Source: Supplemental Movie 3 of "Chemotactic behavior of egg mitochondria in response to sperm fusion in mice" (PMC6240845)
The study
The authors label living mouse eggs with fluorescent dyes and film them with or without sperm, or after drug treatment or injection, to study how mitochondria, intracellular calcium and sperm fusion are related.

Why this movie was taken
It is a drug test without sperm. An unfertilized C57BL/6N metaphase II egg, cumulus cells removed but zona pellucida intact, is filmed in calcium-free M2 medium, to restrict calcium reservoirs to the egg cytoplasm. Red is MitoTracker Red CMXRos, a mitochondrial dye that depends on membrane potential; green is Oregon Green 488 BAPTA-1, AM, a calcium indicator. By the methods, FCCP (1 µM), an uncoupler of oxidative phosphorylation, is added after about 5 min, replaced by fresh medium about 10 min later, and filming continues about 10 min more. Single merged panel, confocal (LSM510Meta), reconstructed from Z-stacks. The printed clock runs from 0 to about 27.7 min; the scale bar's label is not legible here. A companion movie uses ordinary M2 medium.

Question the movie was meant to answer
Do the mitochondrial and calcium signals change when FCCP is added and removed without external calcium, and if so, how and when?

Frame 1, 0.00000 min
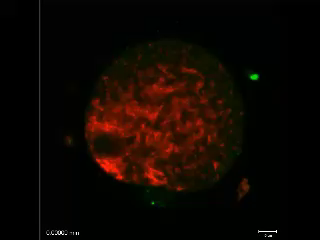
This unfertilized mouse egg is arrested at metaphase II, with thousands of maternal mitochondria supplying ATP for the spindle and for the pumps that keep cytosolic calcium low. Respiration pumps protons out of the mitochondrial matrix, and the resulting voltage, negative inside, draws in MitoTracker and can also drive calcium uptake. The endoplasmic reticulum is the egg's main calcium store. FCCP will carry protons back across the inner membrane, collapsing that voltage; with no calcium outside, any sustained rise in Oregon Green BAPTA-1 should come mainly from internal stores. CMXRos partly binds mitochondrial proteins, so its signal may not track voltage perfectly.

At this baseline, before FCCP, the mitochondria are polarized enough to hold the dye, and they form clumps and strands through the cytoplasm. They crowd most densely around an oval, mitochondria-free zone beside the cortex, probably the metaphase spindle, which excludes organelles and is typically ringed by mitochondria in mouse eggs. Mitochondria are sparser toward the opposite cortex. The calcium indicator is only faint and diffuse in the cytoplasm, consistent with low resting calcium, although a single-wavelength dye gives no absolute concentration. The weakly labelled body just outside the egg, near the dense mitochondria, may be the first polar body.

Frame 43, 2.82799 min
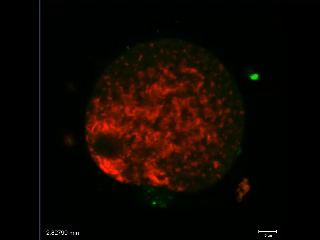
The egg is holding a steady metaphase II baseline, with FCCP still about two minutes away by the stated schedule. Its mitochondria keep their MitoTracker signal and overall arrangement: the same large clumps persist, and the densest still flank the clear zone that is probably the spindle. Only individual strands shift and bend slightly, most noticeably beside that zone. This may reflect slow, actin-driven cytoplasmic movement, known in mouse eggs, although a small focus change could look similar. The crisper mitochondrial detail is mostly video compression, so it does not show a gain in membrane potential.

Cytoplasmic Oregon Green BAPTA-1 stays low and diffuse, with no visible calcium transient. That fits an egg that has received no sperm PLCζ to trigger release from the endoplasmic reticulum. The presumed polar body becomes somewhat clearer, with indicator in small spots. This is probably dye trapped in compartments or a slight focus shift; a local calcium rise cannot be excluded, but the egg itself does not share it.

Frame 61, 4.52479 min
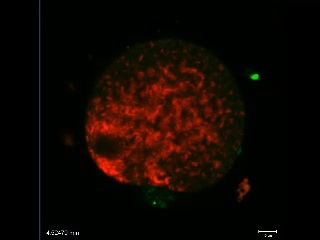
The egg is still at rest, just before FCCP is due at about 5 min, and neither reporter shows a clear response. Its mitochondria keep their MitoTracker signal and the same clumps and strands, densest on both sides of the presumed spindle zone, so their membrane potential has probably not collapsed. Any slight softening of the brightest clumps is no larger than the variation between images. Strands shift only a little over these 1.7 minutes, so the cytoplasm is not streaming strongly, and the mitochondria-free zone stays anchored at the cortex.

Oregon Green BAPTA-1 stays low across the cytoplasm, with no wave or transient, so removing external calcium has not by itself caused a visible calcium rise during this baseline. The indicator spots in the presumed polar body persist in almost the same places, which favours dye trapped in compartments over a brief calcium signal. This stable state is the reference for judging the drug's effect.

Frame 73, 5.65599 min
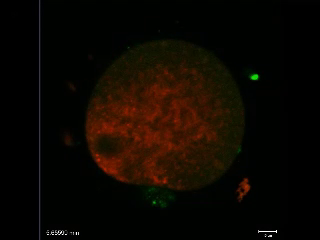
The egg's mitochondria are now depolarizing, the response expected as FCCP enters and carries protons back across their inner membranes. Mitochondria near the cortex lose MitoTracker and definition first, at about 5.1 min, while deeper strands still hold it; by 5.66 min the deep ones have faded too. This outside-in order fits an uncoupler diffusing inward from the medium. The egg's total signal is unchanged at 5.1 min and about a fifth lower at 5.66 min, so dye first spreads into a diffuse haze and then falls. Labelled debris outside stays bright, which argues against focus loss.

Faint clumps remain in their old places around the still-clear presumed spindle zone, so the mitochondria have lost dye rather than dispersed; the residue may be protein-bound.

Oregon Green BAPTA-1 begins to rise over the same minute, to about a quarter above baseline by 5.66 min, evenly and without a wave. The rise is clear where mitochondria are sparse and MitoTracker has barely changed, and the polar body does not share it, so overlap or general brightening is unlikely. With no calcium outside, the source is probably internal. Mitochondria may be releasing calcium as the voltage holding it collapses; in mouse heart cells 1 µM FCCP also raises basal calcium without external calcium (PMC3857829). The cortex near the polar body starts to draw inward.

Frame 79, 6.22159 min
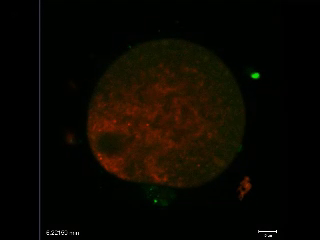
The egg's mitochondria are still losing MitoTracker, by roughly another sixth over these 34 s, a little slower than during the abrupt drop before. Labelled debris outside also dims and shifts slightly in this image, so part of the further loss is probably focus or position. A voltage that has largely collapsed would leave mainly dye bound to mitochondrial proteins.

The mitochondria keep their layout, densest around the presumed spindle, so losing voltage has not visibly rearranged them. A few compact MitoTracker spots now stand out near that zone and deeper inside. They may be dye-rich mitochondria or aggregates exposed as their surroundings fade.

Cytosolic calcium is probably still climbing. The spindle zone contains little MitoTracker, so it gives a cleaner view of Oregon Green BAPTA-1; there, as in the egg as a whole, the indicator is now well above baseline, by about 40% overall. It rises together at cortex and centre, which fits release from stores spread through the cytoplasm better than a wave from one site. The polar body's indicator dips with the focus shift, so that dip says nothing about its calcium.

The egg also draws in slightly on the side facing the polar body, by more than the debris shifts. Adding the drug medium may have pushed or osmotically shrunk it.

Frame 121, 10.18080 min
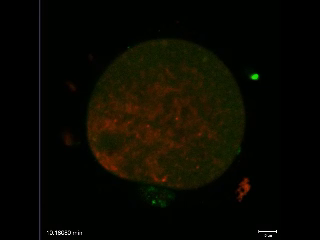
The egg's mitochondria remain uncoupled after about five minutes in FCCP, and its cytoplasmic calcium has probably reached a raised plateau. Oregon Green BAPTA-1 climbs from about 40% above baseline to about 70% by 7.9 min, then creeps to nearly 80% by 10.2 min. The rise is even, and the presumed spindle zone, where MitoTracker interferes least, shares it. One sustained step without waves or spikes is unlike the repetitive calcium oscillations of fertilization. With no calcium outside, the source is probably internal: mitochondria releasing their calcium early, with endoplasmic reticulum perhaps leaking as falling ATP slows its pumps. Indicator redistributing from compartments could contribute, and brightness is not a concentration.

MitoTracker keeps fading slowly while labelled debris outside stays bright, so continued dye loss from mitochondria is likely, with some bleaching possible. The remaining clumps and compact spots keep nearly the same places, so the network has not visibly collapsed or moved. The spindle zone looks less distinct because the surrounding mitochondria have dimmed and the zone itself has brightened in indicator; this does not show spindle disassembly.

The presumed polar body only returns to its earlier indicator level after the brief shift at 6.2 min, so it does not share the calcium rise.

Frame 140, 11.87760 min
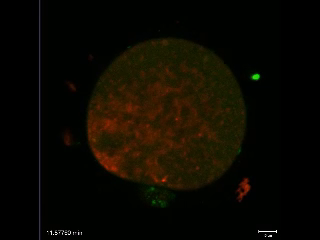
The egg's mitochondria stay depolarized through 11.3 min, then the whole egg changes abruptly. Between 11.3 and 11.88 min its MitoTracker signal rises by nearly a fifth, and its outline begins to grow, by about 2% in area. Clumps flanking the spindle zone strengthen and small clumps reappear toward the sparser cortex, as expected if FCCP is weakening and respiration is rebuilding the voltage. However, the signal also rises in the presumed spindle zone and in mitochondria-poor cytoplasm, so moving dye from cytoplasm back into the matrix cannot be the whole explanation. Dye entering from outside, mitochondria too small to resolve, or a change in the dye's fluorescence may contribute. Debris outside brightens by less than a tenth.

This onset comes about 6.5 min after depolarization began, earlier than the scheduled washout near 15 min. Dye and shape changing together suggest that the medium was exchanged here, though the exchange itself cannot be seen.

Oregon Green BAPTA-1 peaks at about 80% above baseline near 11.3 min and is perhaps slightly lower at 11.88 min, without a wave. Calcium therefore stays raised up to the moment MitoTracker starts to recover.

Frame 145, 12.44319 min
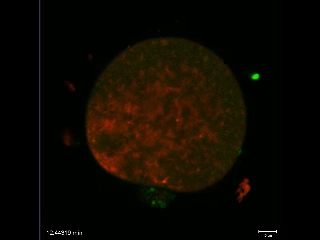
The egg's mitochondria continue to regain MitoTracker, and the egg swells further. Over these 34 s the signal rises by about another 14%, which makes the increase at 11.88 min a sustained change. Clumps on both sides of the presumed spindle and strands deeper inside strengthen most and stand out better, while labelled debris outside barely changes. Respiration is probably outpacing the proton leak again, so some dye is drawn back into the matrix. Mitochondria-poor cytoplasm brightens as well, so part of the gain is not mitochondrial re-uptake. All this suggests FCCP was removed or diluted earlier than scheduled.

The outline grows by about 2% in area and moves outward on most sides, with the largest advance near the polar body. Water entry, perhaps from fresh medium of different osmolarity, or flattening could do this.

The clumps recover in their old places, so the network kept its layout through depolarization. Oregon Green BAPTA-1 now falls modestly, from about 75% to 65% above baseline, including in the spindle zone. Renewed calcium uptake by mitochondria and pumps could lower it, but swelling also dilutes the indicator and could account for part of the fall.

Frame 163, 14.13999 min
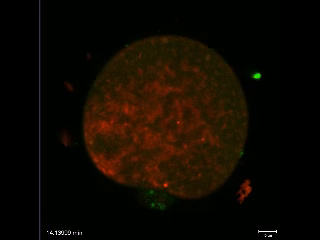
The egg is still enlarging while its mitochondria remain only partly re-energized. Over 1.7 minutes its outline grows by about 7% in area, or 3–4% across, most strongly at the cortex beside the presumed polar body. The MitoTracker spots and strands move apart in proportion, so the whole interior expands and focus change alone cannot explain it. Debris around the egg moves outward less, as it might if the zona were pushed. The egg is either taking up water or flattening. Earlier ATP loss could have slowed the sodium-potassium pump and let ions accumulate, or a medium change may have lowered osmolarity.

MitoTracker gains about another 12%, more slowly than before. A compact spot at the cortex near the polar body brightens strongly, so it takes up dye and is not merely inert residue. Dense mitochondria still flank the presumed spindle zone, which is less distinct because MitoTracker haze fills it.

Oregon Green BAPTA-1 settles at roughly 60% above baseline, without a wave. The swelling dilutes the indicator, so its small fall need not mean that calcium dropped. The polar body gains diffuse MitoTracker and a little indicator; it is being displaced by the egg, so a calcium rise there is uncertain.

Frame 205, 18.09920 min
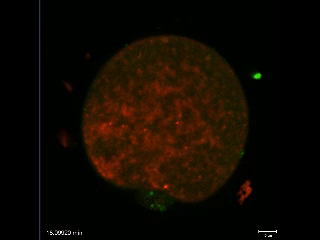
The egg is still enlarging, but much more slowly, and its mitochondria show no second recovery. Its cortex beside the presumed polar body advances most in the first minute, then creeps; the opposite cortex holds still. The outline gains a little under 3% in area over these four minutes. Nearby debris moves much less, so an optical shift is unlikely to explain all of it. Water entry may be approaching a new osmotic balance, or the egg may be deforming against the zona.

MitoTracker stays near its partial-recovery level, with no step around 15 min, when FCCP should be replaced. This strengthens the reading that the exchange came earlier, when MitoTracker first rose near 11.9 min. The same clumps still flank the presumed spindle zone, where haze continues to build slightly. Potential may have plateaued, but dye that has left the egg cannot refill mitochondria, so fuller repolarization could go unseen.

Oregon Green BAPTA-1 drifts down slightly, from about 62% to 56% above baseline, with no wave or step. Calcium has therefore probably not returned to its resting level, although bleaching and dilution make brightness an imperfect guide.

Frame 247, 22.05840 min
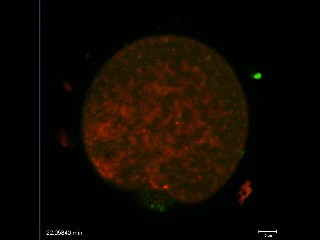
The egg has settled into a near-plateau: its swelling has almost stopped, and its mitochondria have not regained their original MitoTracker signal. The outline grows by less than about 1% in four minutes, as expected if water movement is nearing a new balance or the egg is now held by the zona.

MitoTracker stays in the same clumps around the presumed spindle zone and fades slightly by the end, with a few compact spots nearly lost. Ten minutes after the partial recovery began, the mitochondria therefore show no second uptake. Residual FCCP may still be leaking protons, or too little free dye may remain to report a restored voltage; bleaching could explain the slight fade.

Oregon Green BAPTA-1 remains diffuse in the egg at about one and a half times its baseline brightness, without a wave. Cytosolic calcium probably stays moderately raised rather than returning to rest. In the presumed polar body, one bright indicator spot vanishes between about 18.7 and 19.2 min while its neighbours persist. A dye-filled compartment probably moved out of focus or emptied, rather than calcium falling throughout that cell.

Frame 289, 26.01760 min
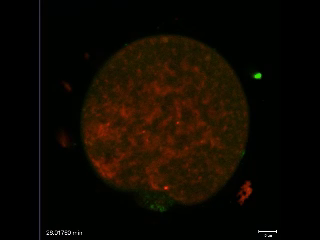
The egg remains in its post-FCCP plateau, with mitochondria that have kept their layout but not their original MitoTracker load. Its clumps and strands stay in place and fade gently over these four minutes, while the nearby labelled debris changes less. Slow dye loss from mitochondria is therefore likely, with some bleaching possible. There is still no second uptake, though the shortage of free dye means this cannot show that voltage is still low. The two brightest compact spots persist as weaker ones fade; because the one near the polar body gained dye during the earlier recovery, it is probably not just inert bound residue.

Oregon Green BAPTA-1 stays diffuse at about half again its baseline level, without a wave or a change in the presumed spindle zone. Calcium therefore probably remains modestly raised, with no sign of a return to rest. The presumed polar body shows slightly more diffuse indicator, too small a change to call a calcium rise.

The cortex beside it creeps outward by only about 1%, so swelling has essentially stopped. The intact outline and retained indicator argue against membrane rupture.

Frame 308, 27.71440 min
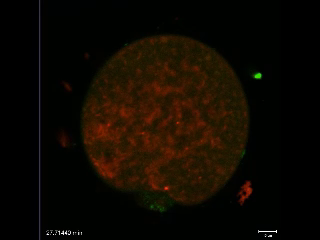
The egg ends the recording in the same post-FCCP state, with its mitochondria still holding much less MitoTracker than before the drug. Over these 1.7 minutes the signal fades very slightly, and there is no late re-uptake. The outline does not grow measurably, so water movement is probably balanced or the egg is held by the zona.

The cytoplasm is nearly still. The pattern of mitochondria changes less than over an equal time before FCCP, perhaps because less ATP is driving organelle movement, although the smoother remaining dye could also hide motion. One compact MitoTracker spot in the middle of the egg shifts slightly while another nearby holds its place, and a spot beside the dense clump near the presumed spindle becomes a little more distinct; slight focus changes could contribute.

Oregon Green BAPTA-1 stays diffuse, without a wave, still about half above its starting level. Without external calcium, this egg therefore lost mitochondrial dye quickly and regained only a little, while its calcium signal rose within about three minutes and never fully returned. Because the rise is clear where mitochondria are sparse, fading MitoTracker does not explain it; internal stores are its likely source.

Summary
In this metaphase II egg, respiration charges the mitochondrial inner membrane. That voltage holds MitoTracker in the matrix and supports the ATP supply for calcium pumps. From 0 to 4.5 min, the mitochondria kept their dye, densest around a clear cortical zone that is probably the spindle, and the calcium indicator stayed low and flat. From about 5.1 min, mitochondria near the cortex and then deeper ones lost MitoTracker, leaving diffuse haze by 5.66 min, as expected if FCCP entered and shunted protons inward. Some dye remained and the mitochondria kept their layout. Oregon Green BAPTA-1 rose over the same minutes, evenly and without a wave: about 25% above baseline at 5.66 min, 70% by 7.9 min and 80% at 11.3 min. The egg meanwhile shrank by about 3% in area. Between 11.3 and 11.9 min three changes began: MitoTracker partly recovered, by about half of its depleted level by 14 min; the indicator fell to about 60% above baseline; and the egg swelled, mostly by 15.3 min. Afterwards MitoTracker faded gently. By 27.7 min the egg was intact, with weakly labelled mitochondria and the indicator still about 50% above baseline.

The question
The movie answers most of this. On FCCP addition, MitoTracker falls abruptly between 4.52 and 5.66 min and the calcium indicator rises, starting together within the 34 s sampling. The rise is clear in cytoplasm with few mitochondria, where MitoTracker hardly changes; debris and the polar body do not share it, so overlap or gain is unlikely. With no calcium outside, internal stores are the likely source, but mitochondria and endoplasmic reticulum cannot be told apart. Removal is less certain. The only later step begins at about 11.6 min, not near the scheduled 15 min. The companion egg in ordinary M2 shows similar dye recovery and indicator fall at about 17 min, near its scheduled exchange, so the step here probably marks an early exchange. Recovery is partial in both signals. Part of the dye rise is cytoplasm-wide, so it is not all re-uptake, and swelling dilutes the indicator, so its fall may overstate any drop in calcium. Brightness gives no concentration, and one egg without a vehicle control cannot settle the cause.

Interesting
1. The egg swells about 5% across and 11% toward the presumed polar body relative to baseline, bulging beside it. Its interior expands in proportion, and surrounding debris moves less. ATP shortage may impair ion pumping, or new medium may differ in osmolarity. The companion egg also swells, but while still in FCCP, before its exchange. Enlargement is fairly certain; a volume gain is not, since flattening is possible. Test with full-volume stacks, vehicle exchange, osmolarity controls and ouabain.

2. The presumed spindle zone becomes less distinct as FCCP acts, and from about 13 min MitoTracker haze fills much of it. The spindle may shrink, rotate or lose its mitochondrial boundary as ATP falls. Confidence is low, because diffuse dye, focus shift and dimming could mimic this. Test with live tubulin and DNA labels, and an ATP reporter.

3. A few compact MitoTracker spots outlast the surrounding signal, and one near the polar-body cortex brightens strongly during the recovery. They may be mitochondria that repolarize well, or lysosomes or other compartments that collect dye; an inert aggregate fits that one poorly. Its gain is clear; its identity is a guess. Test with a matrix-targeted protein, LysoTracker and reversible TMRM.

